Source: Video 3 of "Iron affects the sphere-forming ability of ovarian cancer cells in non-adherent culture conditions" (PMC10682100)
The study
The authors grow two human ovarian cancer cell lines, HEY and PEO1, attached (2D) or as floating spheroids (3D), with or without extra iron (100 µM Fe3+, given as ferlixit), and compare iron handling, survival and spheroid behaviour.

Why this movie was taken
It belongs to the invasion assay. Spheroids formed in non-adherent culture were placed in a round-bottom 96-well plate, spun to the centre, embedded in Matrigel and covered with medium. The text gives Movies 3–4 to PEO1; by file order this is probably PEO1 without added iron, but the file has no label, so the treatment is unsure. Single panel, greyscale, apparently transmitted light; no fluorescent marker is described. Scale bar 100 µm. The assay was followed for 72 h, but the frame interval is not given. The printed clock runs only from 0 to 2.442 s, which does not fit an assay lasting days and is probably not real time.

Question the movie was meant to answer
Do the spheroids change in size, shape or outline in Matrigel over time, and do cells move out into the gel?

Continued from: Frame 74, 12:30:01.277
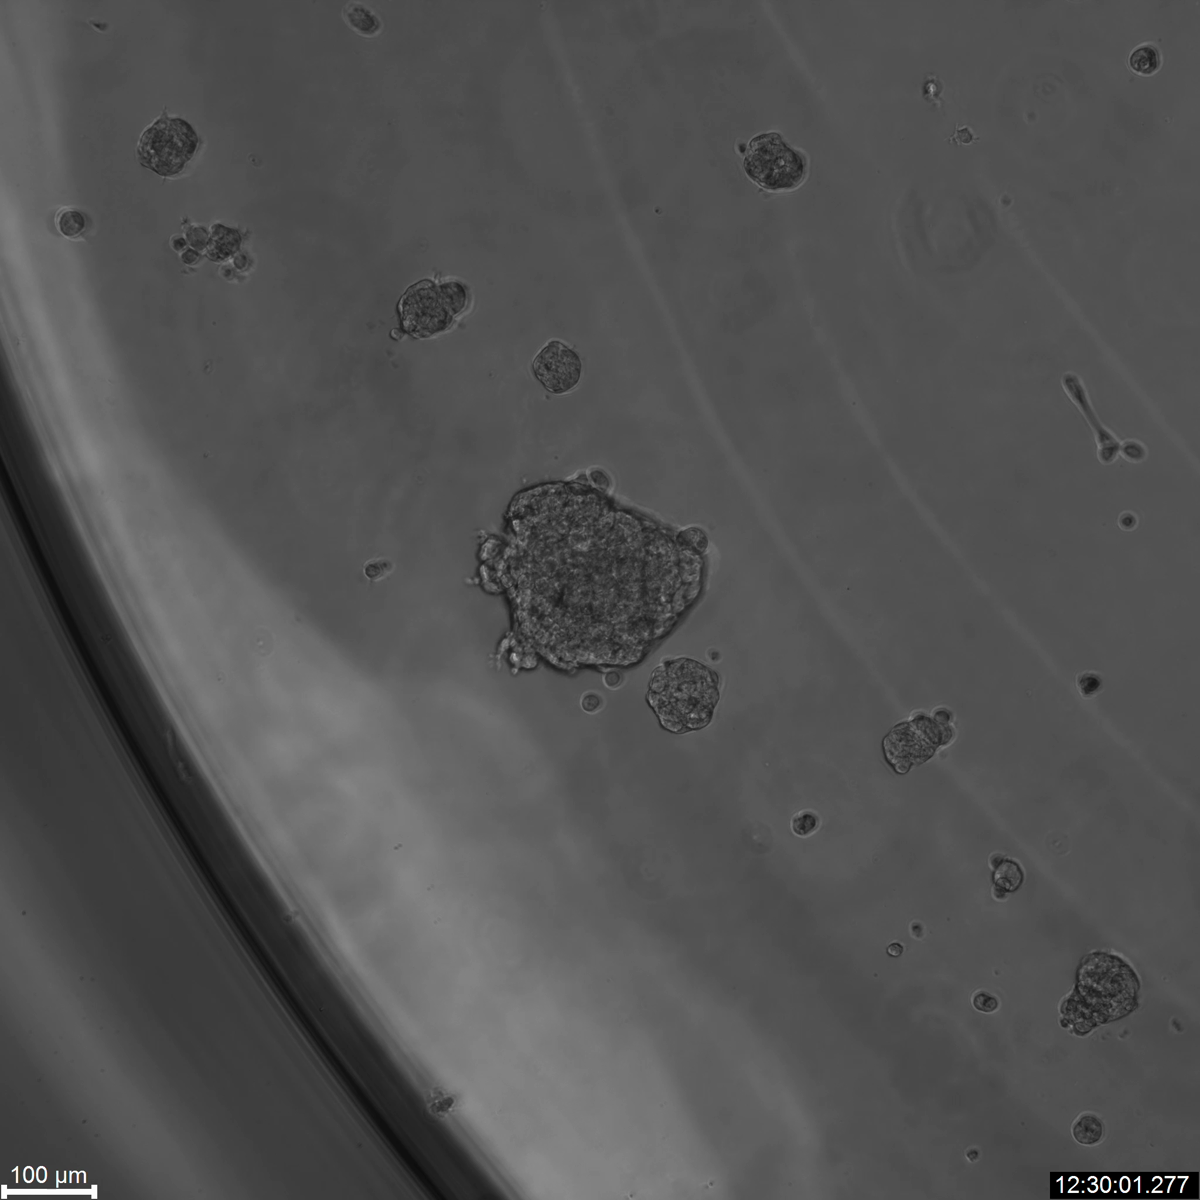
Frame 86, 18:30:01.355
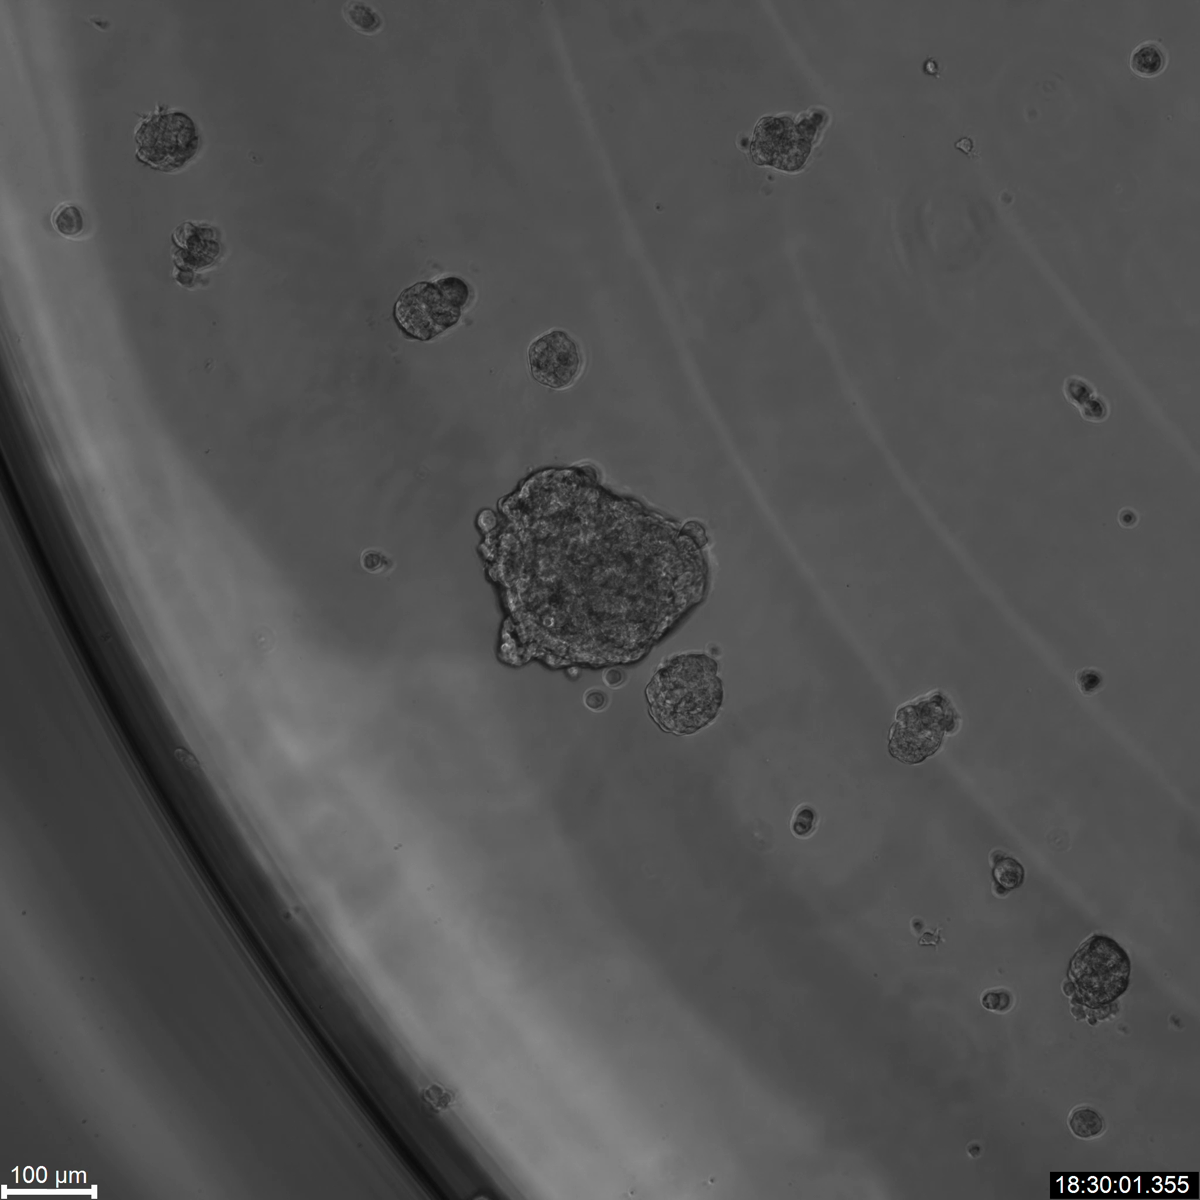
The far chain completes a migration cycle: it stays stretched, then collapses from both ends. Its leading tip creeps about 25 µm farther and the trailing cells rejoin it, keeping a thin spindle until about 16:00; within an hour and a half the tip draws back and the rear draws forward, each by some 35 µm, into a compact two-lobed body. It now lies roughly 130 µm from the round cell it left behind. Actomyosin contraction probably shortens it once grip weakens at both ends, rather than pulling followers to a fixed front. Unlike the earlier spindle's probing, this yields net displacement.

The large spheroid still sends no strand into the gel. Its upper edge bulges outward by about 15 µm, through growth or rearrangement. The former stalk becomes a lobe continuous with the rim, and the upper bud flattens into a row of rounded cells. This reincorporation weakens my extrusion reading, since the cells seem to have kept their adhesion.

Several clusters shift and compact, including the loose beaded mass near the wall. A cluster beyond the spheroid instead grows a pointed lobe by 18:30 and shifts some 20–25 µm that way, probably through matrix traction.

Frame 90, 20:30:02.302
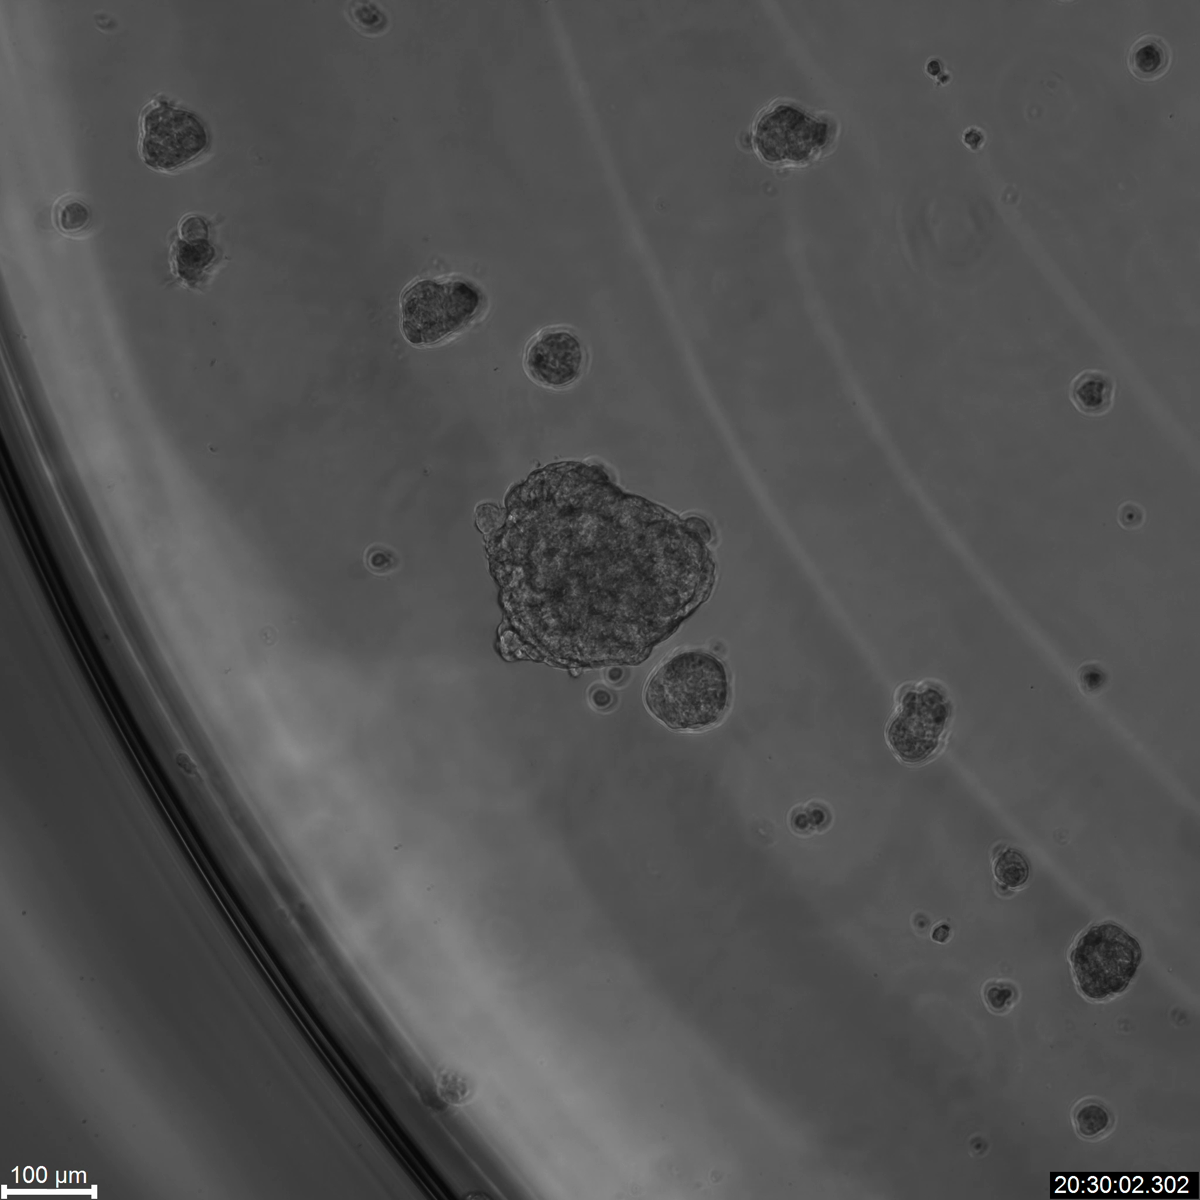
Retraction and compaction dominate these two hours, and the large spheroid stays cohesive, with little change in size and still no strand in the gel. The cluster beyond it keeps its pointed lobe until about 20:00, then largely withdraws it into a blunt body, so that polarity was also transient. The cluster with loose beads near the lower edge draws them in from about 20:00 and rounds up. The far migrating pair merges into one compact body and stays where it stopped, completing its contraction. Cortical actomyosin tension and cadherin contacts probably drive all three.

Shape changes have not ceased. One cluster near the wall develops a blunt point. Its neighbour compacts around the rounded cell that joined it earlier, which stands out at its surface without being absorbed. A doublet below the large spheroid reorients and separates slightly. On the spheroid's wall-facing rim, a rounded body enlarges from about 20 to 33 µm across. That is much larger than the isolated cells and too quick for mitotic rounding alone, so neighbours gathering into a lobe, or swelling, are likelier. A focus shift exaggerates the smoother surfaces, so the spheroid's evener rim is not evidence of tighter sealing.

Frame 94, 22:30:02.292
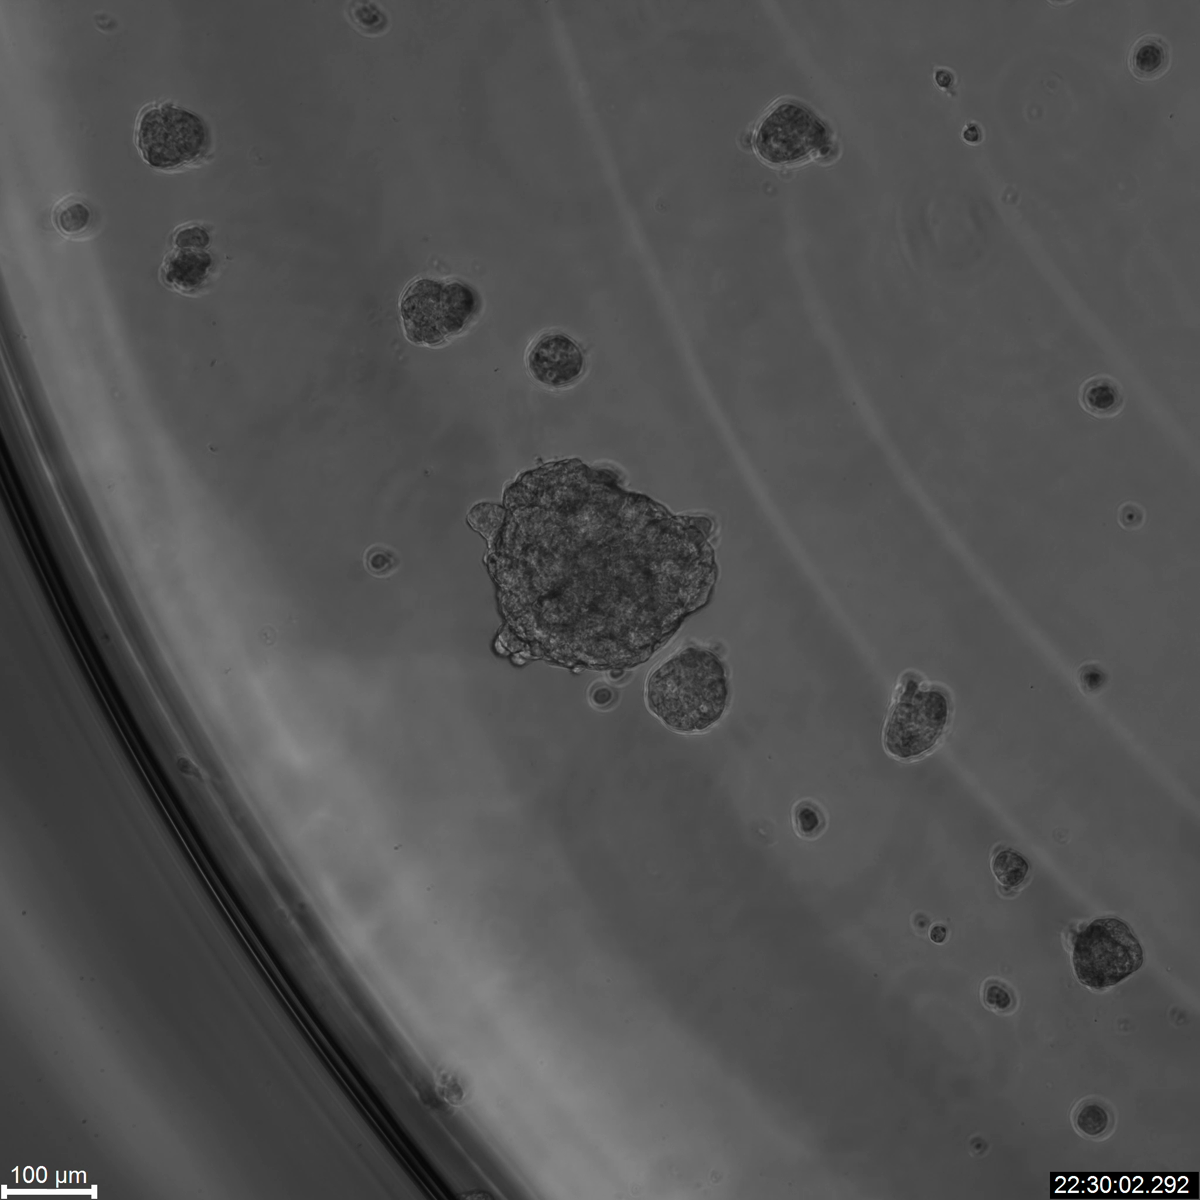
The small groups keep reshaping within an hour or two, while the large spheroid stays cohesive and hardly changes in size. The doublet below it holds its two round cells until 21:00, becomes a several-lobed cluster by 21:30, and is one compact body by 22:30. Division, blebbing or new contacts could produce the lobes; cortical contraction and cell-cell adhesion probably then pull them together. The wall-side cluster loses its blunt point, so that polarity was also brief, and its neighbour draws in its ragged edge to become a two-lobed body.

On the large spheroid's wall-facing rim, the enlarged lobe, wider than a single cell, grows more pointed and reaches roughly 10 µm farther out, still attached by a broad base. This favours local protrusion by cells within the lobe over swelling alone, which should keep it round, though no invasive strand forms. Below, the nearer of the two loose cells is now partly overlapped by the rim. Capture may be starting, but overlap in depth could look the same.

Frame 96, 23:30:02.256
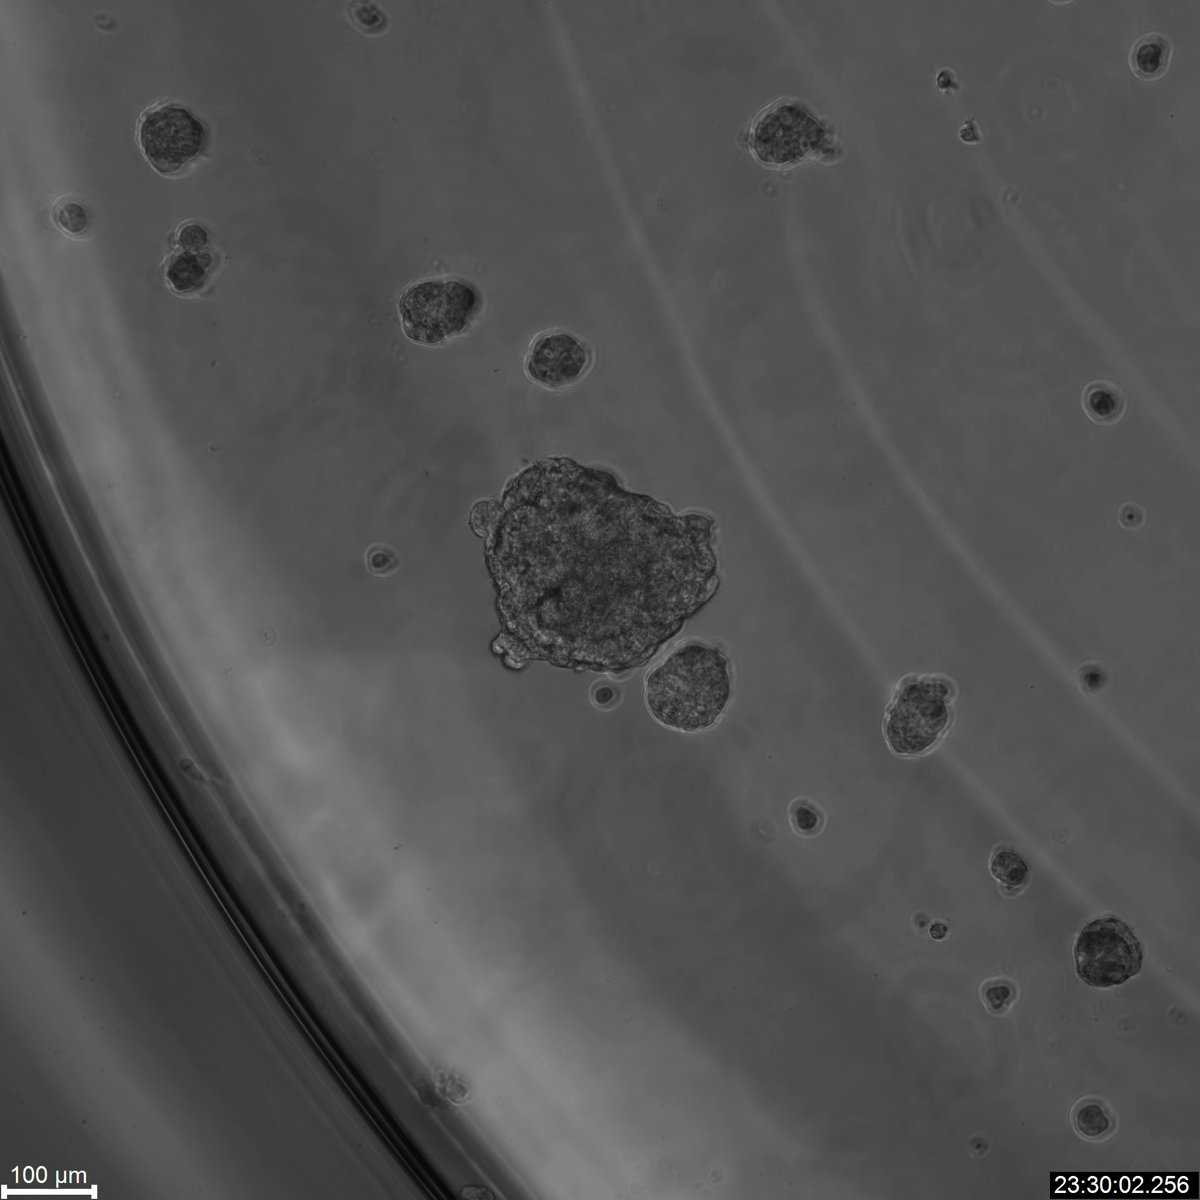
Near 47.5 h, contraction and cohesion still outweigh invasion. On the large spheroid's wall-facing rim, the pointed lobe rounds up by 23:00 without reaching farther, so the protrusion I favoured was transient. At over 30 µm across it is too large for one mitotic cell; a small group of cells under cortical tension, or a swollen one, fits better. On the opposite shoulder, a bulging cell becomes more continuous with the rim, probably drawn in by cell-cell adhesion and cortical tension. The spheroid's outline shifts, but it does not measurably widen and no strand enters the gel.

Below it, the nearer loose cell is no longer visible beside the rim while its neighbour stays put. This is consistent with capture, although the cell may simply lie under or over the spheroid.

Several clusters round up: the one beside the spheroid draws in its small upper bulge, and the large one near the lower edge loses its side lobe, probably through actomyosin contraction. One cluster beyond the spheroid does the reverse, extending a small, ragged lobe slightly farther, by protrusion or blebbing.

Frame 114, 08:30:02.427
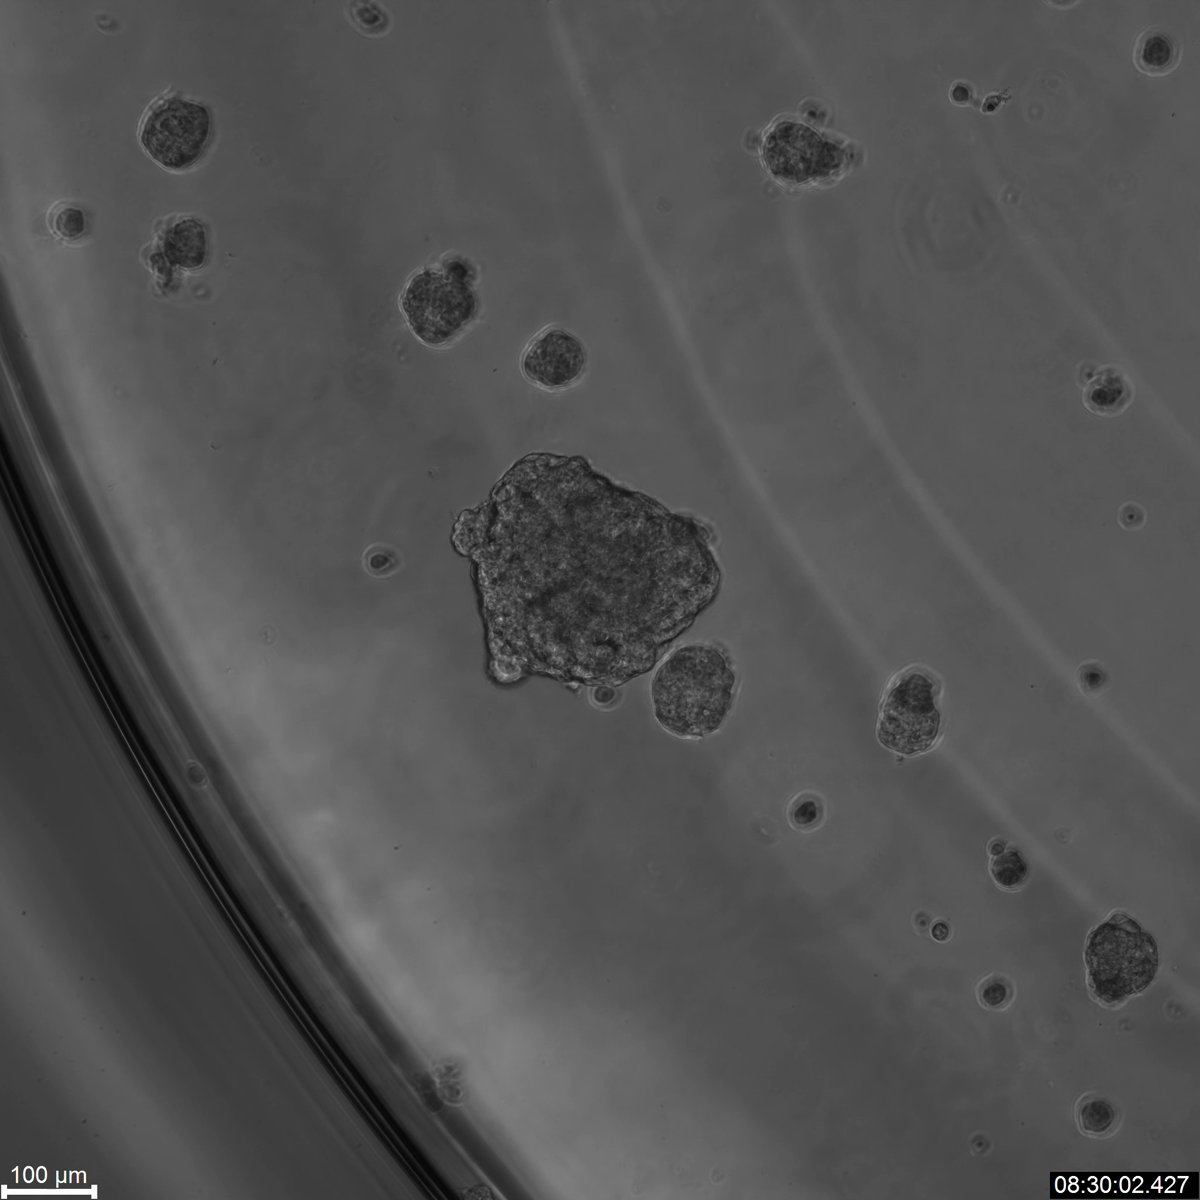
At about 56.5 h the large spheroid is enlarging as a cohesive mass, without sending cells into the gel. Over these nine hours its wall-facing side advances roughly 15 µm between two rim lobes, turning the narrow-necked lower bud into a broad corner. The upper lobe lengthens along the rim to about 50 µm and takes on a multicellular texture, so it grows as a bud of the mass. Proliferation, spreading or rearrangement could drive this, while cadherin contacts and cortical tension probably keep the edge continuous. The spheroid now spans about 250 µm without lobes and 285 µm with them. The lower rim reaches the remaining loose cell, which has barely moved; the spheroid is coming to the cell. The smooth neighbouring cluster stays distinct despite its closeness.

Small groups remain dynamic. The cluster near the lower edge pushes out a lobe around 04:00, then absorbs it into a larger oval. Others acquire rounded cells or ragged beads, through division, blebbing or loosening. Two far single cells, one bearing fine spikes from the start of this interval, draw together and touch by about 04:00; a thin bridge still links them at 07:30 as they begin to part. The spikes suggest matrix probing, and the bridge a lingering contact.

